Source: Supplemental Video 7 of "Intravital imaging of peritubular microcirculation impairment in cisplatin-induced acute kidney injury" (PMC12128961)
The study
The authors give male mice one high intraperitoneal dose of cisplatin (20 mg/kg), a model of acute kidney injury, or PBS as control. They image the exposed left kidney of anaesthetised mice by video-rate laser scanning confocal microscopy, studying flow in the capillaries around the tubules and the behaviour of immune cells.

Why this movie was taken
To follow individual neutrophils near tubules and peritubular vessels. Three panels, left to right: PBS, 48 h after cisplatin, 72 h after cisplatin (panel labels; the written legend says 24 h instead of 48 h). Green: LysM-GFP cells (LysM gfp/+ mice), a myeloid label used here to follow neutrophils. Blue: vessels, labelled with injected anti-CD31 antibody. The same recording is shown as a raw movie, LysM tracks and a merged movie; coloured lines are cell tracks, with colour giving transit time, the time a cell stays in the field (0-10 min, blue to red). One image per minute for 10 min; the printed clock is in minutes. A grid is overlaid, but its spacing is not stated.

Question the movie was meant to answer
How do LysM-GFP cells move, and how long do they stay in the field, in control and cisplatin-treated kidneys?

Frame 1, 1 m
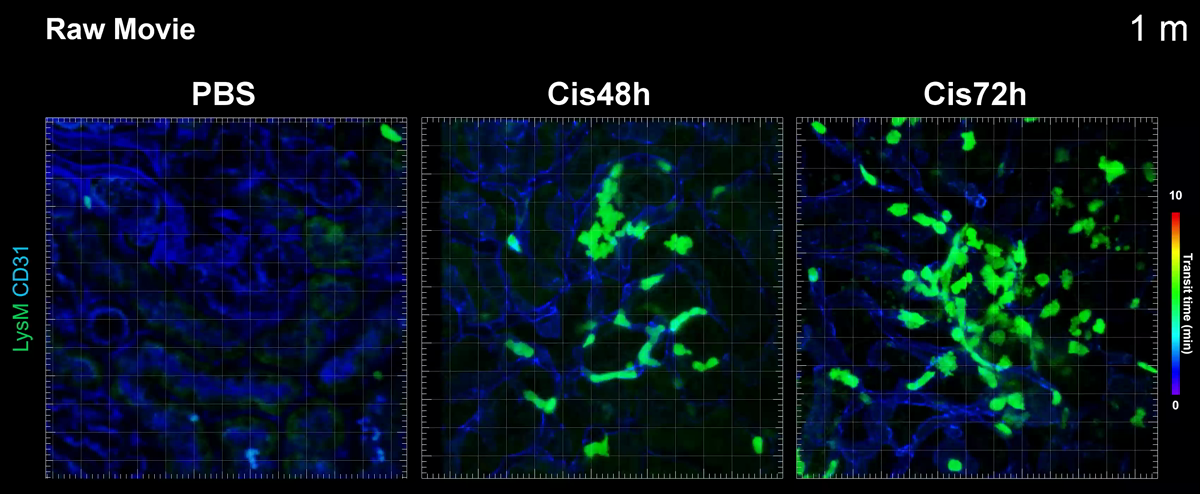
The kidney cortex packs tubules against a mesh of peritubular capillaries, which bring oxygen and take back what the tubules reabsorb. Anti-CD31 marks the endothelium of this mesh, which outlines dark tubule profiles. In other unchallenged mouse kidneys, some neutrophils already scan the cortical capillary wall, and their number does not rise over two hours of imaging (PMC6916672). Cisplatin accumulates in proximal tubule cells, and from other work injured tubule cells release chemokines that attract neutrophils (PMC6627318). The movie tests whether LysM-GFP cells, mostly neutrophils but possibly also monocytes or macrophages, pass through, crawl or stay.

The control kidney is close to its resting state: only a few LysM-GFP cells are present, including a small one beside a vessel, and the faint haze over tubules is probably autofluorescence. At 48 h after cisplatin, myeloid cells have already accumulated in clumps and in elongated, curved forms that follow the tubule borders, as expected of cells confined in or hugging capillaries. At 72 h they are far more numerous, with a dense central aggregate and many separate, rounder cells where CD31 is weak, so some may have left the vessels, though capillaries out of focus could also explain this. These are separate fields, and a single frame shows accumulation, not movement or dwell time.

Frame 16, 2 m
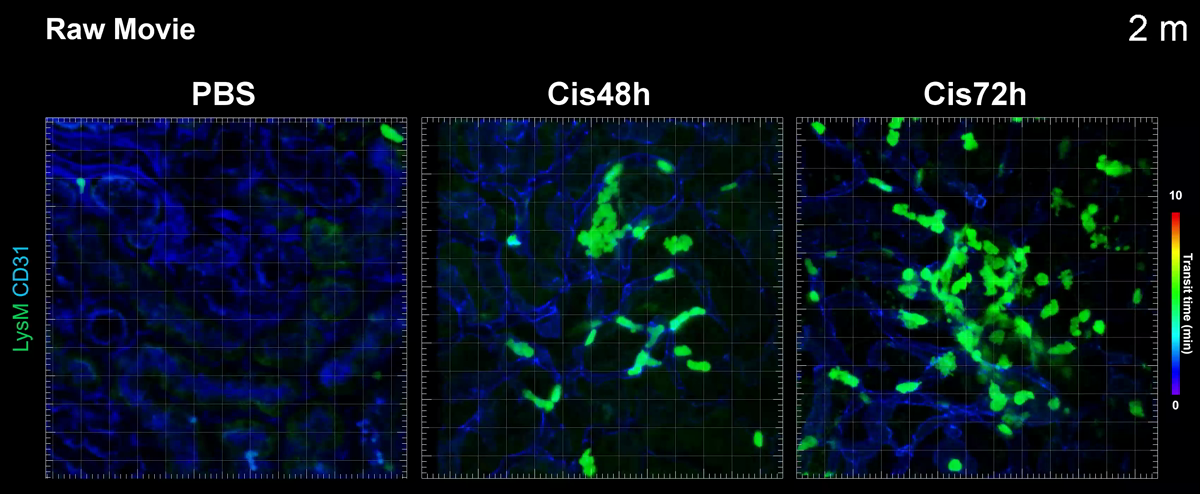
The accumulated myeloid cells are now split by behaviour: most are held in place, while some move or leave within a minute. At 48 h, the large clump keeps its outline, as expected of cells arrested by adhesion or physically plugged in a narrow space. Nearby, the long curved strand along a tubule's lower border has gone, leaving the CD31-lined capillary largely bare. Its cells probably crawled along the vessel toward the neighbouring group, or detached into the blood; one image per minute cannot separate these. Other cells shift or change shape: one rounds up, another bends more sharply into a V, and the group near the lower edge turns and moves toward the edge. This suggests active motility or squeezing through branches.

At 72 h, the central aggregate persists and only some peripheral cells shift or disappear, including an elongated one that advances a short way, so retention dominates. In the control, the small cell beside the vessel moves on by about its own length while another stays put, so residence there is sparse but not absent.

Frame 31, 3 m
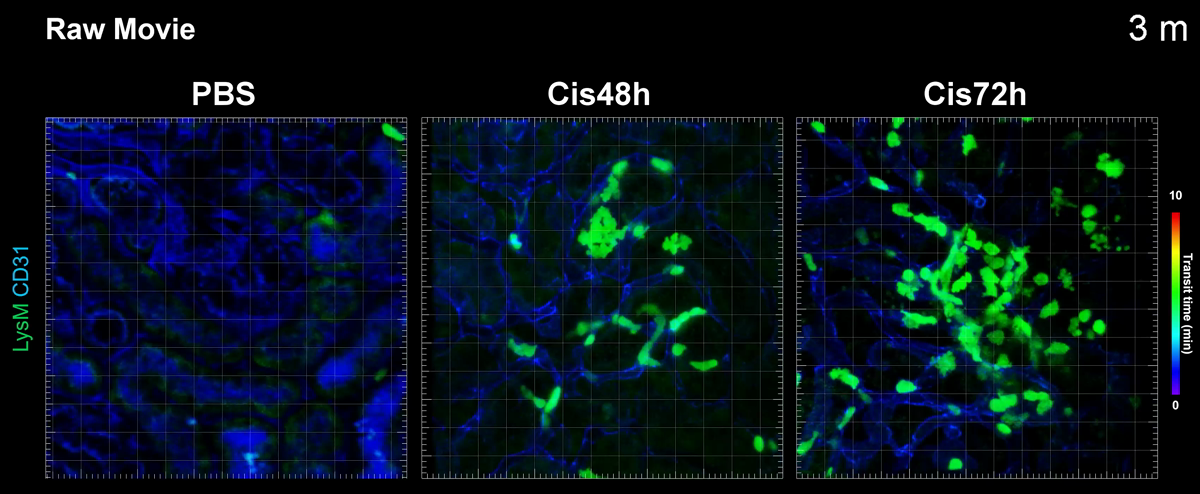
After cisplatin, adherent myeloid cells keep remodelling within their groups while the groups persist. At 48 h, the large clump becomes a compact, rounded mass with a thinner, partly separated strand of cells above it, so it is a loose cluster that rearranges rather than a rigid plug. Below it, LysM-GFP cells stretch into an S-shaped form along a CD31-lined capillary bend, which fits crawling or squeezing, and the V-shaped cell or pair becomes Y-shaped. The lower-edge group keeps moving in the same direction and is now mostly beyond the field. At 72 h, the central aggregate stays while peripheral cells shift or newly appear. Image coverage there has begun to shrink from the right-hand side, so cells missing at that edge cannot be counted as leaving.

In the control, the small cell has crawled or been carried another body length along the vessel, away from the tubule, and looks smaller. The CD31-channel signal now fills several tubule profiles inside their autofluorescent rims. Endothelium could not make CD31 there within a minute; filtered free dye or antibody fragments reaching the tubular fluid are possible, as is a focus shift.

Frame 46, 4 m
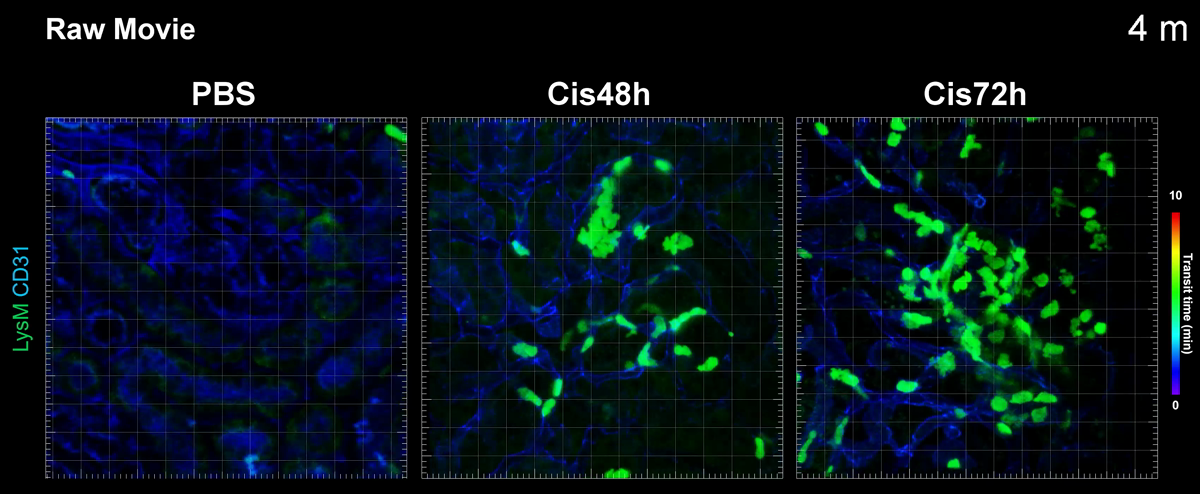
At 48 h after cisplatin, myeloid cells in the retained groups keep rearranging, and some groups come apart into individual cells. The Y-shaped form separates into three bodies, so it was several cells in contact rather than one branched cell. The S-shaped form along the capillary bend breaks into shorter pieces, probably several cells moving in file. The large clump and its strand merge into one elongated column, as if cells were packing along a shared path, possibly a vessel. A group comes back into view at the lower edge about one body length farther along. It is probably the group that slid past the edge a minute earlier, so this looks like migration rather than replacement. At 72 h the core again holds while peripheral cells shift; one upper-left cell stretches thin along a vessel, consistent with crawling.

In the control, the small cell near the right edge fades almost completely, by leaving or dropping out of focus, while the one on the upper vessel slows and stays in view. The luminal CD31-channel signal dims while the tubule outlines stay similar. That favours filtered label being carried downstream by tubular flow over a large focus shift, though it does not prove it.

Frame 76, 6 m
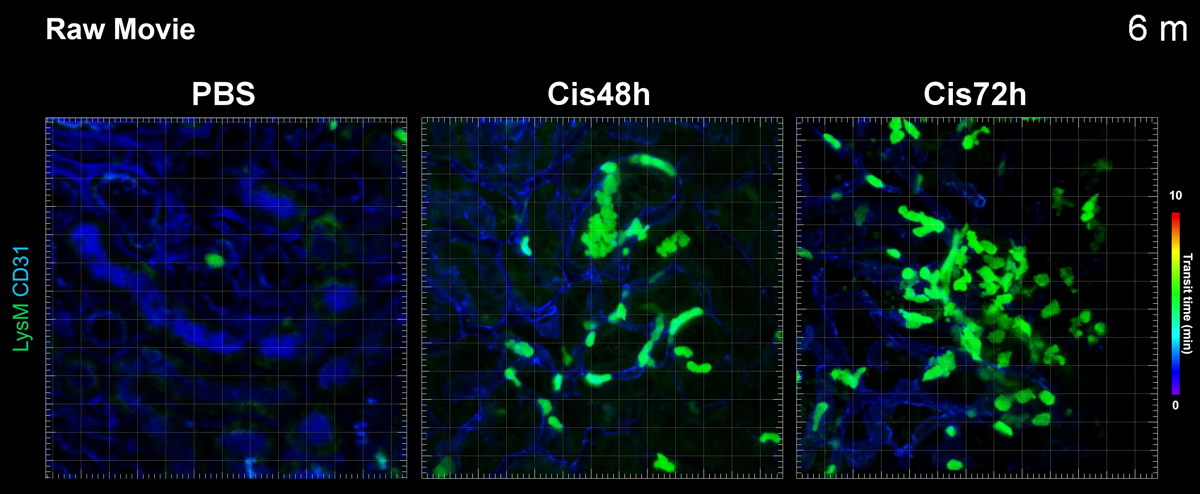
In the control kidney, a LysM-GFP cell enters the field while tubular fluid appears to carry label through different nephron segments. The rounded cell appears among peritubular vessels between 5 and 6 min, so it was probably delivered by blood and paused, though movement into the focal plane would look the same. The cell that travelled along the upper vessel is gone by 5 m. CD31-channel signal first fills one tubule profile, then a long curved lumen and several others as the first dims. Neighbouring outlines hold steady, which strengthens the case for pulses of filtered label over a focus shift.

At 48 h after cisplatin, the upper column persists, while a cell across from it stretches into an arc along the tubule border, as expected of crawling or squeezing through a curved capillary. Below, the files break up and cells redistribute around another tubule, one curving along its vessel. The lower-edge group keeps travelling, about one body length per minute, through tissue with little CD31.

At 72 h, the core still holds. The thin upper-left cell shortens and rounds up, so its stretch was reversible, and a second cell advances along the same vessel toward it. A cell beside the lower vessels disappears.

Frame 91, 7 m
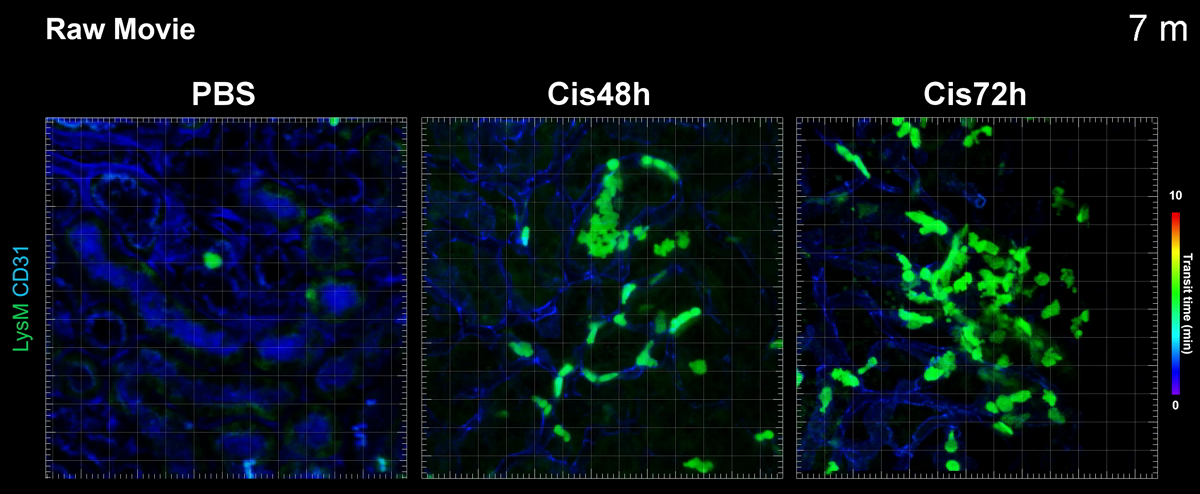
Cells at 48 h after cisplatin now redistribute along the capillary loops while their larger aggregate stays held. Around the lower tubule, a crescent along the CD31-lined bend resolves into two LysM-GFP bodies in file, another cell lies as a wedge at a branch, and an elongated cell appears on the vessel above. This fits crawling and squeezing through narrow lumens, although cells carried in by blood could also contribute. The upper arc barely advances, but a rounded body separates at one end, so it was at least two cells in file. The column beside it persists, its base broadening.

At 72 h, the core again holds. The two short upper-left cells meet on their vessel and form one long, notched body with about their combined area. Nearby, a mobile cell pulls free from a retained pair left of the core, while the pair stays in place. So contacts with retained cells both form and break.

In the control, the newly arrived rounded cell stays for another minute, so it has at least paused, while the one at the upper right corner, which had been edging outward, leaves view. The long lumen's label dims as a neighbouring profile brightens, again favouring tubular flow.

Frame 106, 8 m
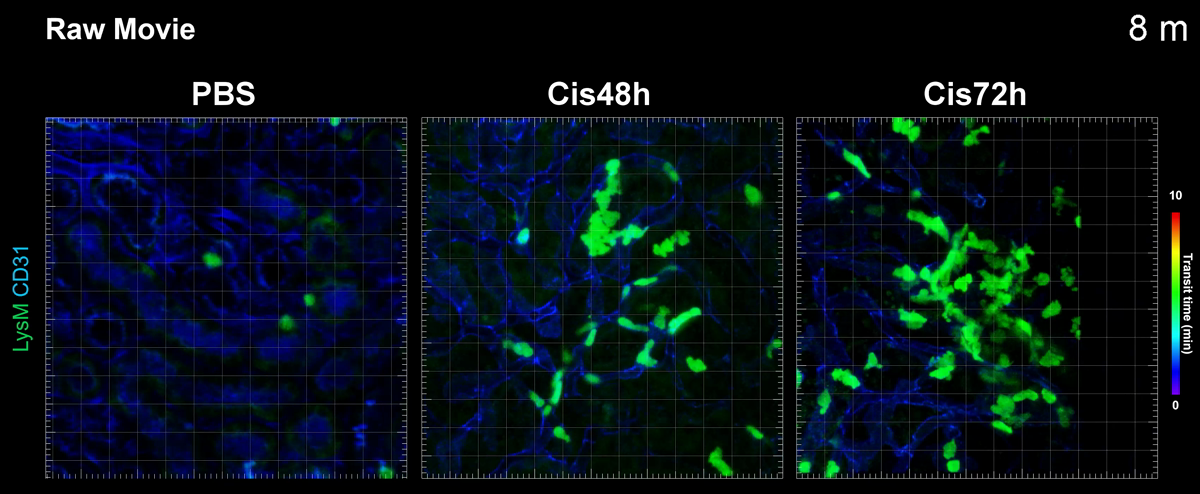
Myeloid cells reach the control peritubular region in small numbers even without injury. Two rounded LysM-GFP cells now lie near the right-hand tubules, one where only a faint signal stood at 7 min, so it may have come into focus, the other probably newly delivered by blood. The earlier arrival has barely moved in two minutes, so it is pausing rather than streaming past. Label dims in several lumens together, as expected if a filtered pulse is clearing, but the tubular autofluorescence also weakens, so a slight focus change may contribute.

At 48 h after cisplatin, the column holds while its surroundings turn over: the arc shrinks to a small remnant, one of the two bodies along the lower bend goes while its rounded neighbour stays, and new LysM-GFP cells appear farther right. Detachment or crawling could explain the losses.

At 72 h, the core persists while small cells appear at its left and upper margins. The long upper-left body shortens and thickens but keeps nearly the area of the two cells that met, and no cell reappears at either starting place. So both cells probably remain, pressed together.

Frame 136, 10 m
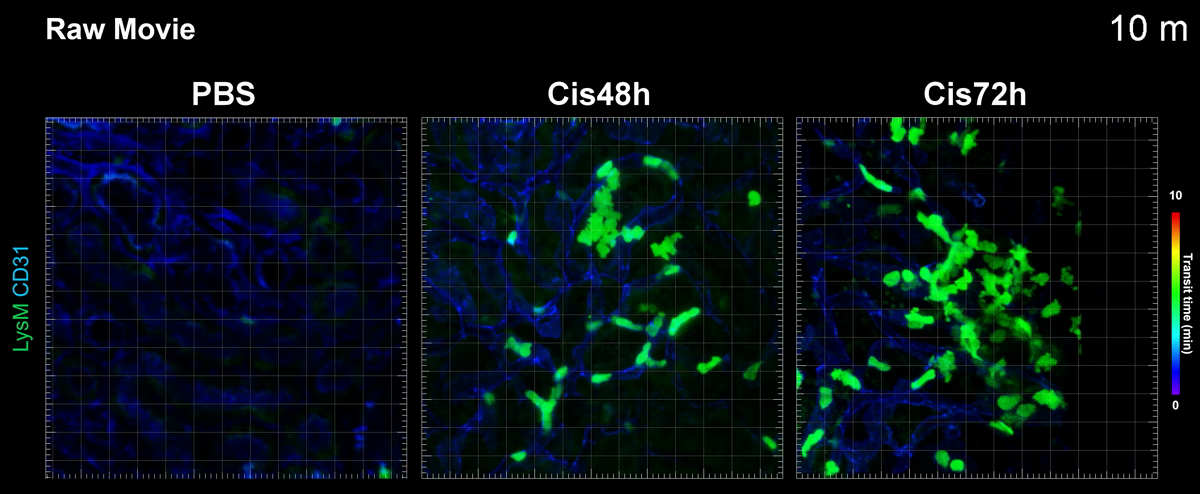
Brief stops in the middle of the control field now contrast with prolonged retention after cisplatin. The earlier control arrival is gone by 9 min, after about three minutes in view. One neighbour also goes, and the other follows by 10 min, leaving a small, thin body along a vessel and cells at the field's edges. Re-entry into blood flow is likely, but the tubules also dim strongly at 10 min, so the last loss may partly be a focus change.

At 48 h, the column has lasted, while LysM-GFP cells meet in a Y at a capillary branch and the travelling lower-edge group passes out of the field. The arc re-forms along the upper tubule border, so its earlier shrinkage may have been partly loss of focus rather than cell departure.

At 72 h, the core has lasted all ten minutes, although cells within it may have exchanged. The joined upper-left pair draws out into a dumbbell while moving along its vessel, which favours two active cells in file. Below the core, one cell that had merged with a retained neighbour stands apart again. Whether adhesion, plugging or tissue entry holds the core remains unresolved.

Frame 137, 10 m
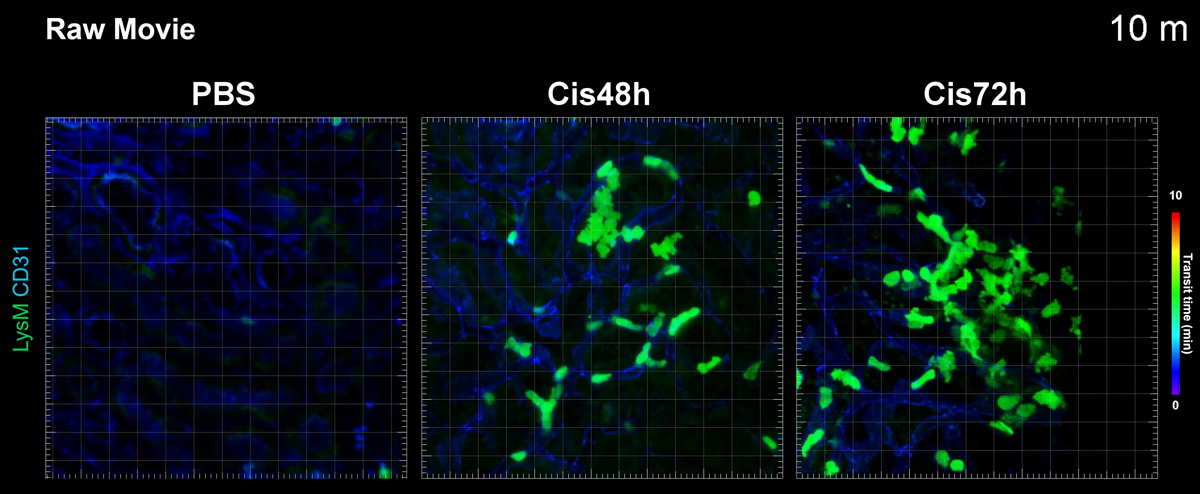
No biological time has passed: the clock still reads 10 m and every LysM-GFP cell, including the Y-shaped group at the 48 h capillary branch, is unchanged. This is the last time point held on screen, so the stillness is not evidence that cells have arrested.

The recording therefore ends with few myeloid cells in the control, mainly at the edges of the field, while the 48 h column and the 72 h core are still occupied. Because those groups were present at the start and have not left by the end, ten minutes is only a lower limit on how long the aggregates last. Individual cells may stay for less time, since the raw images cannot follow each one inside a dense cluster.

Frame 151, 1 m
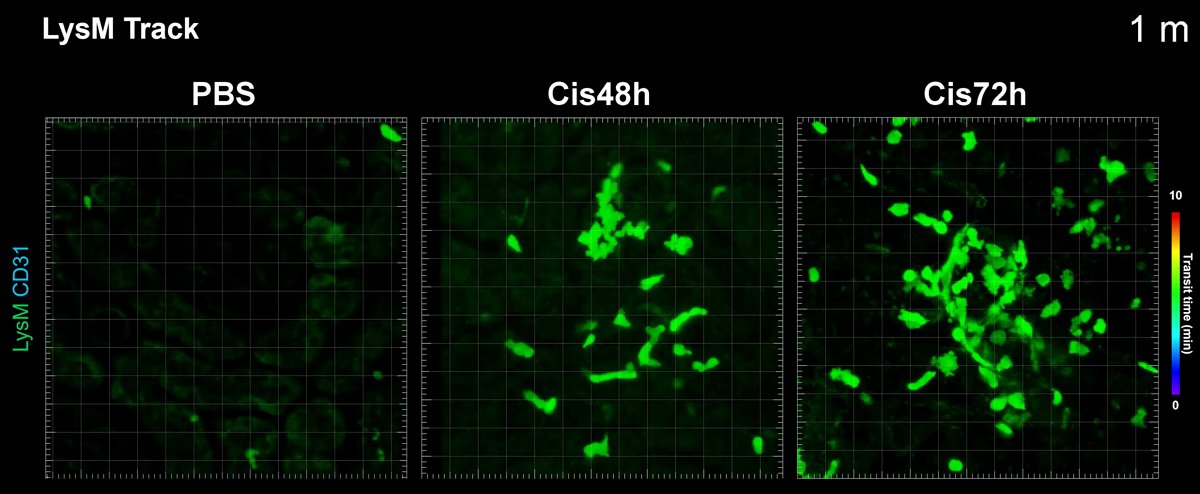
The kidneys have not reset biologically: the clock returns to 1 m because the same recording restarts with only the LysM-GFP channel, so the missing CD31 signal is not vessel loss. No tracks are drawn yet.

Setting start against end shows which sites hold myeloid cells. At 48 h, the clump and several smaller bodies occupy nearly the same places at 1 and 10 min, while the strand along the lower tubule border is lost and the lower-edge group has travelled out of view. At 72 h, the core and several cells on its left also match. The upper-left site is occupied at both times, but by a larger body at the end, after a second cell joined from farther up the vessel. So an occupied site does not always mean an unmoved cell. In the control, the cell beside the tubule at 1 min is gone by the end.

At 72 h, about the right-hand fifth of the field has lost image coverage by 10 min, so cells missing there cannot be counted as departures.

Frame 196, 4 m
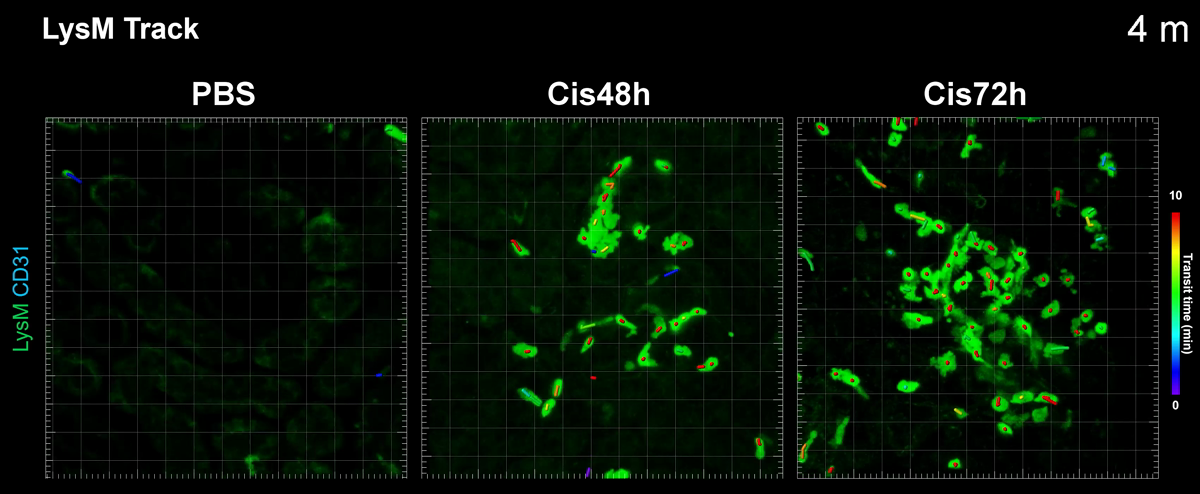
The myeloid cells retained after cisplatin now look like mostly long-staying individuals, rather than a cluster kept full by rapid exchange. At 72 h, many LysM-GFP cells in the core carry tracks near the 10 min limit, yet their paths are only short stubs, as expected of arrested or trapped cells that jostle in place. Long-duration colours already appear at 2 m, so colour reports the whole track, not time elapsed. In crowded areas, linking errors could still hide some exchange.

The thin upper-left cell also has a long-duration track as it stretches, and a neighbour nearer the corner has its own, so that vessel holds two persistent cells. Intermediate tracks lie mainly around the core.

At 48 h, long-staying cells line the column and lower tubule border, while cells between these groups have short transits. The lower-edge group is also given a very short track, which stops where it slides beyond the field; when it comes back into view it has no track, so its transit time is cut short. The lower-left form separates into three bodies, two of them fairly long-staying and one with intermediate tracks. In the control, the only two visible tracks are brief, although the bright corner cell carries none.

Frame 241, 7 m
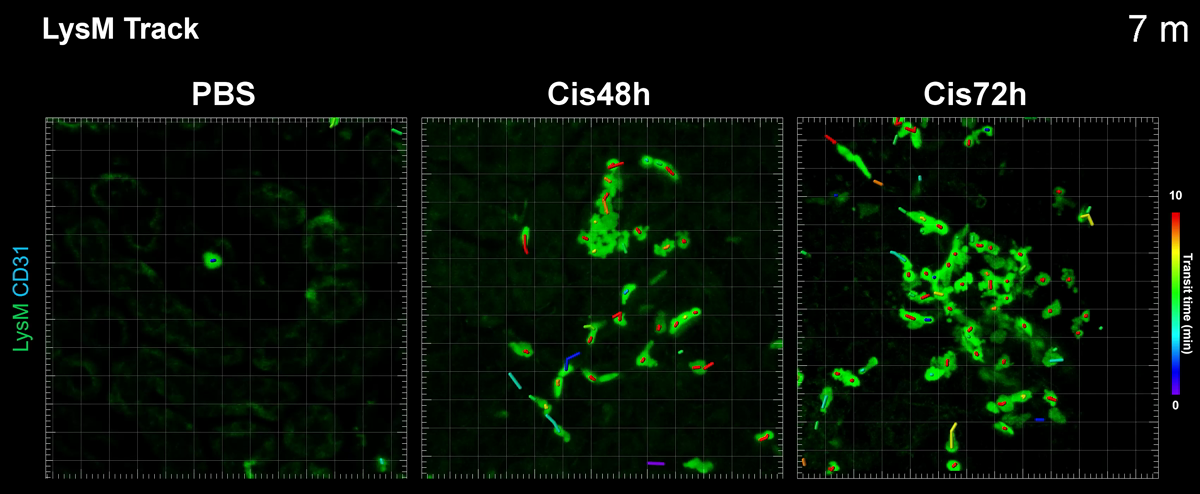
After cisplatin, moving myeloid cells join and leave neighbours that stay put, so the groups exchange members at their edges while the retained cells hold. At 72 h, one LysM-GFP cell below and left of the core stretches, advances and by 6 m lies against a ragged, long-staying cell. Another slides to the core's left margin between 6 and 7 m. In the opposite direction, a cell lying over a retained pair at the left pulls away by 7 m, and the pair keeps its two long-duration stubs. These mobile cells carry intermediate or short transit tracks. Attraction by signals from arrested cells, as in neutrophil swarming elsewhere, is possible, but cells following capillary paths would look the same.

At 48 h, a shorter-staying cell travels along the lower-left tubule border while the column's cells remain. The lower-edge group crosses several body lengths with only broken, brief tracks.

At 72 h, two separate long-duration tracks flank the long upper-left body, as expected if two cells have met there.

In the control, the new rounded arrival has a brief track, supporting a short pause. The corner cell, now gone past the edge, shows a short-to-intermediate track, and a cell at the top edge has a longer one.

